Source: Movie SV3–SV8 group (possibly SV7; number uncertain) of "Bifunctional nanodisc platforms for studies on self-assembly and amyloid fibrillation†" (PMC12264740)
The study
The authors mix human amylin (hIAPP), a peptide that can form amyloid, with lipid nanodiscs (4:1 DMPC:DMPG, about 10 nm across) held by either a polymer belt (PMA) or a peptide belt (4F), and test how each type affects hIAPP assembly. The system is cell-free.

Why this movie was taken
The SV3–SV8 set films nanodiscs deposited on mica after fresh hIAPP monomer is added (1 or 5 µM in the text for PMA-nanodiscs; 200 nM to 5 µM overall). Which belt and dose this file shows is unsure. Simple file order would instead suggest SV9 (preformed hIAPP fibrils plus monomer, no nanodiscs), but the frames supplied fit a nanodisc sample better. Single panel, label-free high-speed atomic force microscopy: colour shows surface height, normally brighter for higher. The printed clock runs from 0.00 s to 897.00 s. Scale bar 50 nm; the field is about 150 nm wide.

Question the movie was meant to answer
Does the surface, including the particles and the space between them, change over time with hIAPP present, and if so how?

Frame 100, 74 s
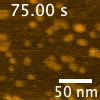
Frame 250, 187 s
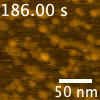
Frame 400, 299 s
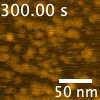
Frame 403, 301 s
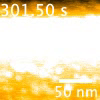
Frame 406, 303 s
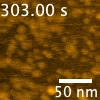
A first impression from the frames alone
Free surface fills to a nearly continuous low film, with no fibril in 15 minutes. Frames: raised material covers a little over a third of the field at 75 s, about three fifths by 300 s, three quarters by about 460 s and about four fifths by 697 s. Relief roughly halves, while bodies about 10 nm wide stay compact. Coverage was steady at 36-64 s, so filling starts after the off-scale episode. Knowledge: cationic hIAPP is attracted to anionic lipid and should also be attracted to mica. Inference: hIAPP or small oligomers are captured as a non-fibrillar layer, which may compete with fibril formation. The images cannot identify the material.

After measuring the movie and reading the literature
Amylin fills gaps between nanodiscs, as already reported
After the amyloid peptide amylin is added, the bare surface between lipid nanodiscs fills over about ten minutes with a lumpy layer and no clear fibre is seen, which the authors already report using a frame of this very movie.

The movie asks what hIAPP does to mica carrying small lipid discs. It is SV4: 4F nanodiscs, 1 uM hIAPP added at 66 s, matching the off-scale interval. Its 858 s frame looks the same as a panel of Fig. S3.

Three limits come first. No movie shows buffer injection, hIAPP on bare mica or a label, so the filler is not identified. Competition with fibril formation is untested. Each condition has one movie.

The observation is real. Before addition, and for about 50 s after it, bodies about 10 nm wide cover about 17% of the field at a half-height threshold. New bodies then appear between them; coverage reaches 33% by 300 s and about 50% after 445 s. The height distribution goes from strongly skewed to symmetric and its peak moves to a higher level. Relief falls 35-40% with little change in noise. The first reader's larger area fractions depend on threshold. His 'low film' fits only the later part: until about 300 s the arrivals are separate bodies as tall as those already there.

With 4F discs, 2 of 2 movies at 1 or 5 uM fill after addition, with half-change at 177 s and 20 s. In 4 of 4 movies at 1 or 5 uM the tallest particles lose height above their local floor; in 2 of 2 at 0.2 uM they do not. A landmark followed in the 5 uM 4F movie sinks into its surroundings and narrows, which a rising floor explains and a blunter tip does not. Against this, both PMA movies were crowded at the start and their thresholded coverage ends lower, so they show loss of relief, not visible gap filling. The 0.2 uM 4F movie has much larger bodies and a temporary rise in coverage, so it is a weak control. Particle width in the main movie rises for a while before falling.

I conclude that hIAPP addition very probably causes the filling. hIAPP itself is the simplest filler, but recruited lipid particles remain possible.

No smooth fibril is visible. Beaded strips at 190-400 s follow a direction already favoured at 55-85 s and are not claimed as fibres; the authors see thin fibres with 4F discs even without hIAPP.

Little is new. The source text states the filling within about ten minutes and the absence of fibres, and Fig. S3 shows it for both belts and three doses. What the pixels add is a rough time course. Interest is low.

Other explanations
1. Filler is largely extra nanodiscs, or lipid and 4F debris, recruited by hIAPP (about 0.25). For: arrivals in the main movie match the existing bodies in height (55 and 52 units). Against: unbound sample was washed off in the general protocol; arrivals in s011 trend shorter (54 to 46); the late layer is smoother than a disc array. Not excluded.

2. Tip change or poorer tracking as main cause (about 0.07; may add to late smoothing). For: relief keeps falling late, and widths rise in mid-movie. Against: bodies appear one by one, noise is steady, the late tall particles and the s011 landmark narrow instead of broadening, and timing follows dose.

3. Display scaling or background flattening (below 0.05). Absolute floor is not recoverable, but skew and body count do not depend on offset.

4. Drift to a denser patch (below 0.05). Drift is tens of pixels, but filling continues after it slows, and s011 fills with landmarks in view.

5. The strips are short fibres (about 0.1), either hIAPP or the thin short fibres that the authors also see in 4F-nanodisc precipitates without hIAPP (Fig. S4). Against: their direction is already favoured in the 55 s and 85 s averages; no comparable strips in 3 of 3 other 1-5 uM movies inspected.

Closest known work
Nearest: PMC12264740 (source, opened): same movie, same filling, same absence of fibrils; only the time course is left as new. PMC3634446 (opened at passages): simulated hIAPP monomer adsorbs quickly to anionic POPG through K1 and R11; same charge-driven capture, no mica, film or imaging. PMC7352471 (opened at passages): review by overlapping authors of HS-AFM of amyloid-beta and amylin, with polymer inhibition of amylin; same method, no gap filling in the passages read. PMC13740689 (opened at passages): AFM of early hIAPP oligomers and fibrils with DPPC or DPPS vesicles; same peptide and lipid question, no real-time filling. PMC11476711 (listing only): oriented Abeta25-35 fibrils on mica; bears only on the strips.

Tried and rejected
Thresholded coverage as the only measure: it follows the display floor and threshold, falls late in s011 (0.42 to 0.17) and ends lower in both PMA movies, so skew, modal height and particle height above local floor were added. Moment skew was dominated by a few bright particles and rose again late (1.1 to 2.3). Drift correction failed before about 63 s (correlation 0.12 near 40 s), so pre-addition discs in the main movie were not followed to the end; the tallest-three measure there is a population measure. A first averaging script returned only missing values and was rerun. No fibril detector was calibrated on a fibril movie, so absence of fibrils is by eye in a 150 nm field.

